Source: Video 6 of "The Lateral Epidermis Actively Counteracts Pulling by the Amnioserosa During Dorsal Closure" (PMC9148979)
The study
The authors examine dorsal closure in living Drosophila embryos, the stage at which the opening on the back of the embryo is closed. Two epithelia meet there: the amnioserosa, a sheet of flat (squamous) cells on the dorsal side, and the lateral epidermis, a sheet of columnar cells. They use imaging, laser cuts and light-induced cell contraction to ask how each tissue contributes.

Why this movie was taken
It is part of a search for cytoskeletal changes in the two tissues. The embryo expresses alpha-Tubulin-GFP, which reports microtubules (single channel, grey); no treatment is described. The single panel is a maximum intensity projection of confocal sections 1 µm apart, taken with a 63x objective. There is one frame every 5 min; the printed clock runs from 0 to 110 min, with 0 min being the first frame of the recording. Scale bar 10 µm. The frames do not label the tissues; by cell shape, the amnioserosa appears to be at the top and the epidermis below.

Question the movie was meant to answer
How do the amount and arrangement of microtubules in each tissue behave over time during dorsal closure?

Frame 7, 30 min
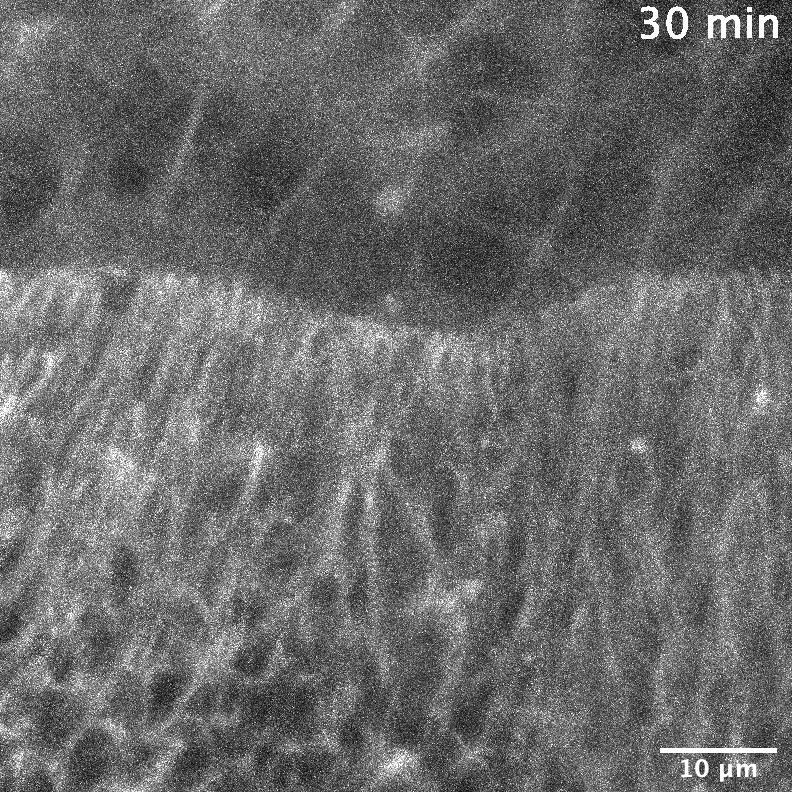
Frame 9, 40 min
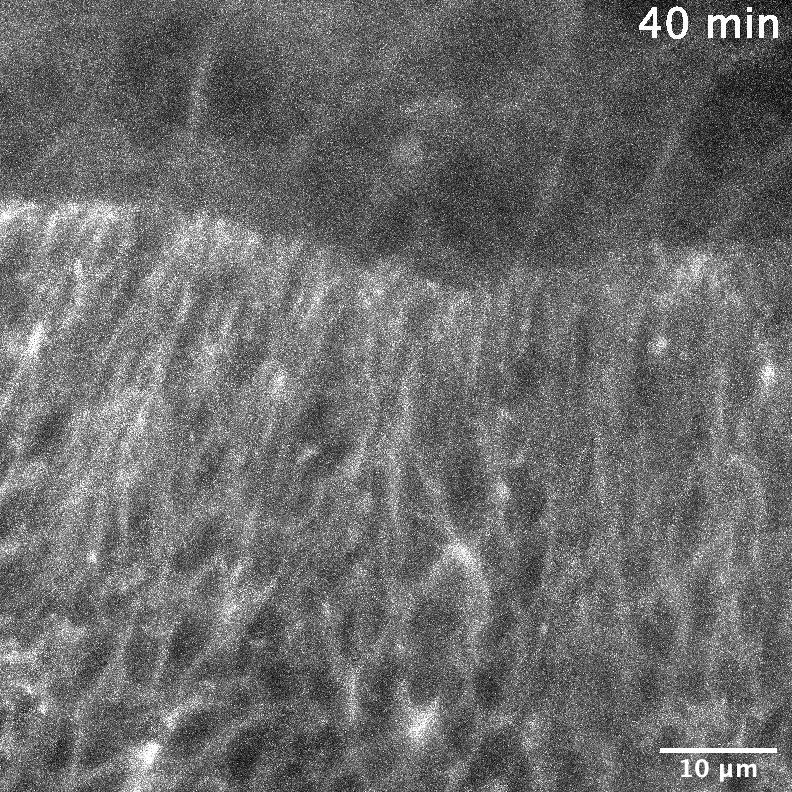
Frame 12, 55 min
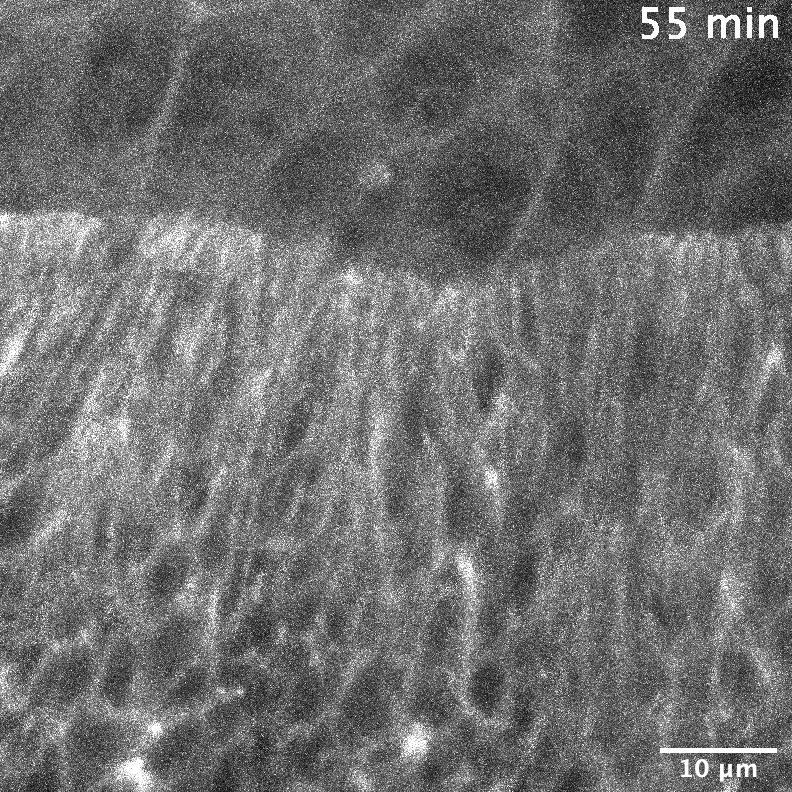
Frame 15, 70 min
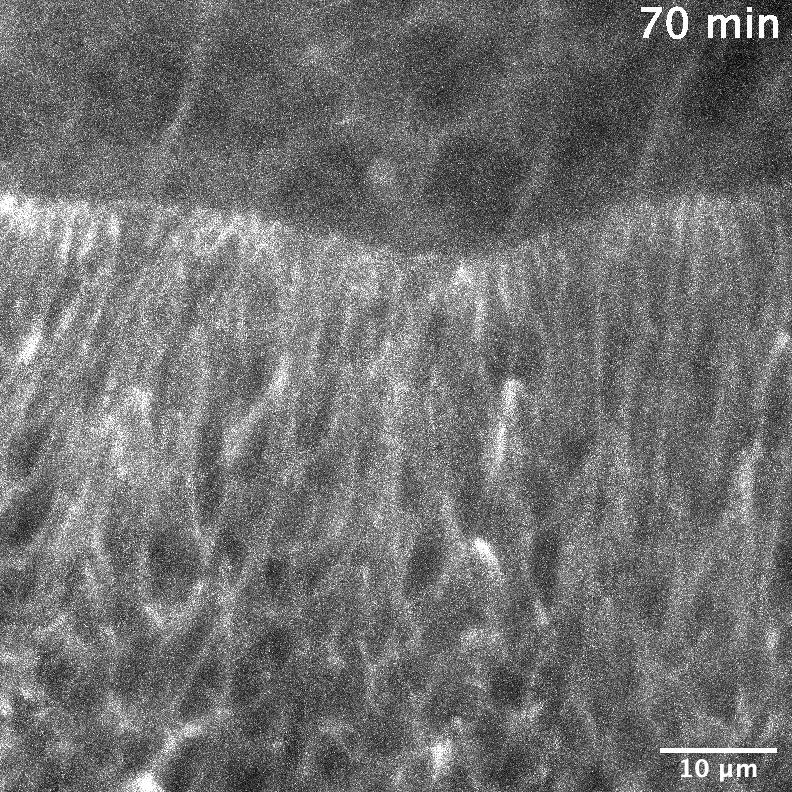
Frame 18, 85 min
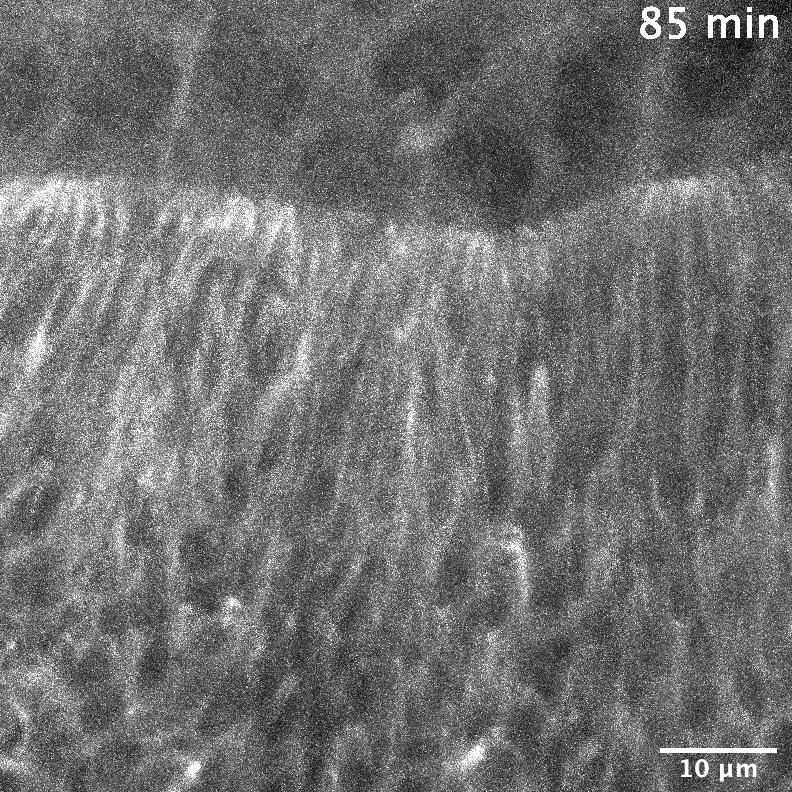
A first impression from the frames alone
A lasting gap in the tubulin rim lies where an amnioserosa bundle meets the front. The rim on this flank is two tubulin-rich patches separated by a dim gap about 3-4 µm wide, perhaps one or two cells. It is clear at 50-105 min and suggested from about 25 min. An oblique amnioserosa bundle, or its straight continuation, reaches the front at or within a few micrometres of the gap while both tissues move dorsally. The notes call the rim only patchy. Two guesses: an amnioserosa junction loads or deforms those front cells differently, or a segment border or groove sets both the gap and the attachment. The frames show the coincidence but not its cause, and it is one site in one embryo.

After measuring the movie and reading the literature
Lasting dim notch in tubulin-rich tissue edge
In one fly embryo, one spot about 4 µm wide at the advancing skin edge stays poorer in tubulin than its neighbours for nearly two hours and travels with the end of one microtubule bundle in the tissue ahead, but the five other bundles followed meet normal or bright edge, so the pairing may be chance or a shared landmark.

During dorsal closure the first row of epidermal cells carries a bright tubulin rim. The first reader saw a lasting gap in it and noticed an amnioserosa bundle ending there. I tested the two claims separately. Everything below is one gap, on one front, in one embryo.

What is missing comes first: there are no unprojected sections, membrane or segment markers, cuts, or second live tubulin movie, so no cause can be tested.

The gap is real. After straightening the front, it can be followed from the first frame to frame 22, fading at 23, earlier than the reader thought. Rim signal is 0.71-0.85 of its neighbours in 23 of 23 frames; with a preset path that does not seek the minimum it is 0.73-0.86 in 22 of 23 and 0.95 in the other. It is about 4.4 µm wide, moves with the tissue, and is confined to the first 5-6 µm. A long groove should dim more than that, but a shallow dip of the edge remains possible.

The coincidence is also real. A bundle end lies 0.2-2.5 µm from the gap in 23 of 23 frames, about 1 µm to the right, at the gap's border in later frames.

The proposed loading by bundles does not hold as a rule. The reader said it would be refuted if other bundles meet bright rim as often as gaps. Of five other tracks, none lands in a gap: 0 of 103 frame-landings are below 0.85, against 17 of 23 for this bundle. Across 158 landings the rim is average. In favour of a link, only 14% of shifted tracks lie as close to a bundle end, 10% with strong bundles only. That is suggestive but not significant for a single event, since both sheets move joined and carry any first coincidence along.

I favour a stable difference between front cells (inference), with a bundle ending beside them by chance or a shared landmark. A segment border is plausible, because leading-edge genes are patterned within segments (PMC5344535), but further dips are weaker and not clearly periodic.

The source paper prints this movie in Fig. 7A and averages tubulin by tissue; the passages and panels I read do not describe the gap. Fixed tubulin views also have an uneven edge. The papers opened do not report this pairing in the passages read. What is new is a single low-tubulin site; many fronts with membrane and Engrailed markers would decide its cause.

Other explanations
1. The amnioserosa junction depletes or loads the front cells beneath it (reader's first guess), about 8%. For: the lasting closeness, as good in only 10-14% of shifted tracks. Against: 5 of 5 other bundles do not show it; the bundle meets the gap's border. Untested: force, and whether bundles mark junctions.
2. A segment or compartment border sets the gap, perhaps also the bundle (reader's second guess), about 20%; it is one form of the cell-identity explanation and overlaps it. For: leading-edge genes are patterned within segments. Against: only one site under 0.85 along about 46 µm to its right; the next dips, 0.90 at about 17 µm and 0.88 at about 38 µm, are weaker and not clearly periodic. Untested: no marker.
3. A shallow dip, focus or overlap artefact at the edge, about 10%. For: only projections exist, so it cannot be tested. Against: signal is normal 6-10 µm behind and amnioserosa just ahead matches the flank within about 3 µm; a long groove should dim more.
4. Noise, bleaching, display or front mis-tracing: rejected; a local ratio in 23 frames, visible by eye, saturation under 0.5% of frame 1.

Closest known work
Nearest: PMC5344535 (opened in passages): leading-edge genes are patterned within each segment of about 10 cells. Same: edge cells differ by position. Different: gene expression, not tubulin. Left as new: one lasting low-tubulin site in the rim.
PMC9148979 (opened in passages): same movie; tubulin rise by tissue, no gap described.
PMC5339884 (opened in passages): tubulin in leading-edge cells, parallel bundles and protrusions; no gap or amnioserosa contact in the passages read.
PMC2882433 (opened in passages): mixer cells and intercalation at segment boundaries, linked to tension; searching for tubulin or microtubule gave no hit.
PMC3208594 (opened in passages): front cells form the interface and bear force; adhesion, not tubulin.
PMC5851697 (opened in passages): aligned microtubule bundles in Megaselia epidermis and amnion; no such gap in the passages.
Jankovics and Brunner 2006 was seen only as a citation, not read.

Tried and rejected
Whole-front test: 158 landings show no link with rim level, while the same detector finds the known gap bundle. Tracks of the other bundles were hand-guided, so ranks could shift a little. Shifted-track test of closeness: 14% (all bundles), 10% (strong) as close, not significant. Minimum-seeking bias checked with a preset path: gap stays in 22 of 23 frames. Sense-organ spots in Video 1 as a segment ruler gave too many false peaks and were dropped. Texture registration served only as a rough drift check. E-cadherin movies cannot test a tubulin gap.

